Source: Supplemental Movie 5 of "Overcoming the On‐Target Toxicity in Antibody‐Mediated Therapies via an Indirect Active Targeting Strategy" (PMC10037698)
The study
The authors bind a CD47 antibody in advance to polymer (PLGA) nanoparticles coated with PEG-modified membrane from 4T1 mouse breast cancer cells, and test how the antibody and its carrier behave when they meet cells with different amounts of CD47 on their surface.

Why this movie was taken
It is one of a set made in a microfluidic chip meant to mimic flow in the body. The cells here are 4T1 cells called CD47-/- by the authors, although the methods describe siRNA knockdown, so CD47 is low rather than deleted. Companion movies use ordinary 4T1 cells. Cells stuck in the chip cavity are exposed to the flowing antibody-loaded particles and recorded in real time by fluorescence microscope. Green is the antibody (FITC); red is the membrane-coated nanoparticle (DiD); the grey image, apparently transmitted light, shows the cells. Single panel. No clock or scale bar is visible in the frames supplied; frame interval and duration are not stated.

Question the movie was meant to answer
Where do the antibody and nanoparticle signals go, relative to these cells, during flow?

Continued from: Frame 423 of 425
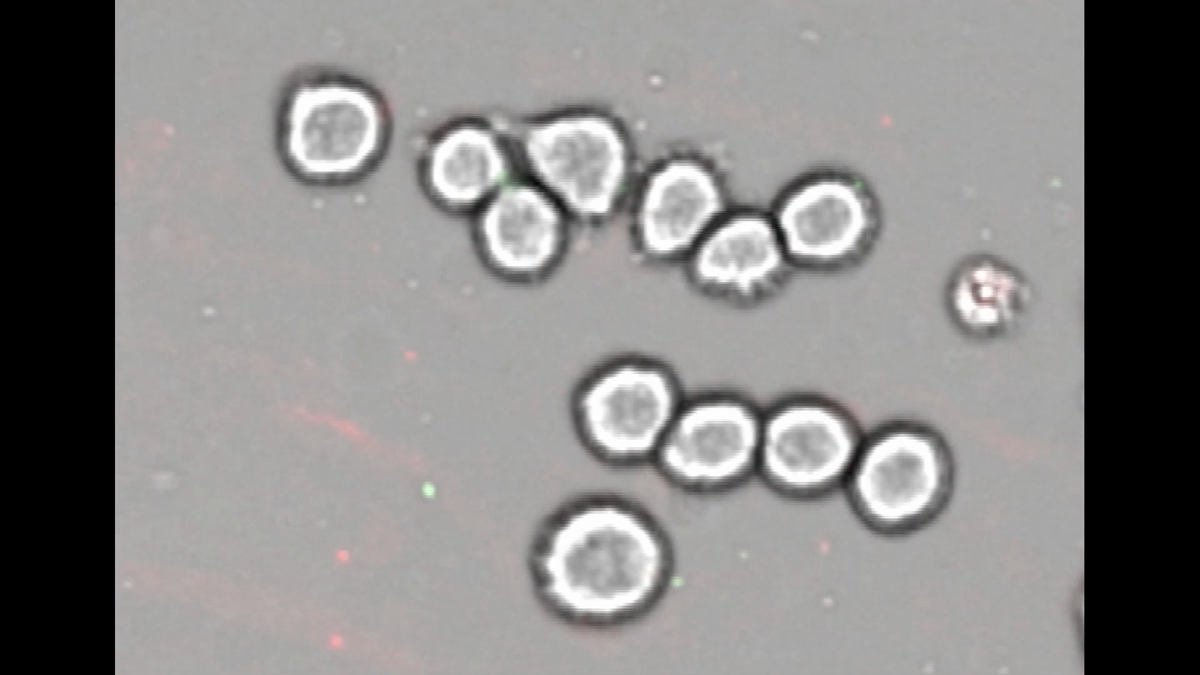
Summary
A carrier-borne antibody can reach a cell if the whole particle binds or if antibody leaves its reversible bond on the particle coat and rebinds cell CD47. Knockdown makes landing sites scarce, and across the roughly 43 exposures that show the cells (frames 77–425) no cell gained a rim of either signal. DiD-labelled carrier arrived sporadically, mostly as streaks bending around cells. Close contacts cleared by the next exposure or nearly so: the chain's first cell (98–107), the isolated cell (182–190), the trio's lower cell (282–290), the trio's largest cell (323–332) and the upper group's end cell (340–357). One cell–cell junction held a compact DiD fleck from 232 until it dimmed and was gone by 398. A diffuse DiD haze lay in the notch under the chain's first two cells from start to end. Some carrier stuck off the cells, including a spot beyond the upper group from 290 and a faint patch beside an older spot from 365. FITC stayed in a patch between the trio's cells and a few specks. Cells kept their overall shape. Scarce CD47 bridges probably let drag win, with PEG and brief contact as possible contributors; elsewhere, antibody-coated particles bound less at higher shear and more where the target was abundant (PMC4741872).

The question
Partly answered. Most DiD carrier passes these CD47-low cells or touches them briefly; what persists lies mainly off the cells, in the granular body, or in sheltered notches. FITC forms no rim and does not visibly spread (compare 77, 148, 282, 357 and 423). Frames 98–107, 323–332 and 340–357 show the close passes and their loss most clearly. The companion movies show what labelling looks like. Ordinary 4T1 cells given the same kind of carrier have FITC over about 39% of their area in the first exposure shown, against about 0.2% here, and those given free antibody rise gradually from about 3% to 34%. The contrast supports a role for CD47. However, the carrier companion starts already labelled, its DiD then jumps as FITC drops in a single step, probably a change of acquisition, and dose, flow and display are not known to match. The movie also cannot show whether antibody stays on the moving particles. No moving FITC object is evident in any exposure here, although moving FITC specks are seen in both companions, so the antibody on each carrier is below what this display shows. Bright cell centres are partly saturated, so the absence of signal is most secure at the rims and weaker for uptake.

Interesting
1. Sheltered sites kept carrier far longer than open membrane did: the fleck at the chain's third–fourth junction and the haze under its first two cells. Slow fluid, wedging, residual CD47 or sticking to the chip could explain this. I am fairly sure of the retention but unsure of its cause. Confocal imaging with uncoated or antibody-free particles, at several flow rates, would help.

2. FITC foci occur without evident DiD at single points on the upper group's end cell, the trio's largest cell and the large cell. All are present from 77. The first two brighten by about a quarter and a half over the movie, while the trio patch dims by about a tenth and a bright off-cell speck holds steady. This could be slow capture of antibody by residual CD47, but another off-cell fleck gained FITC near 140 and a focus shift is possible. My confidence is low. Simultaneous two-colour imaging, an isotype-control antibody and CD47 staining would test it.

3. The small granular body keeps DiD throughout while the open membranes of intact neighbours stay bare. A dying cell could be a CD47-independent sink for carrier or free dye; the related dye DiI can pass between cells and label dead ones (PMC10353338). I am confident of the signal and moderately so of cell death. Annexin V and propidium iodide staining, with a free-DiD control, would test it.

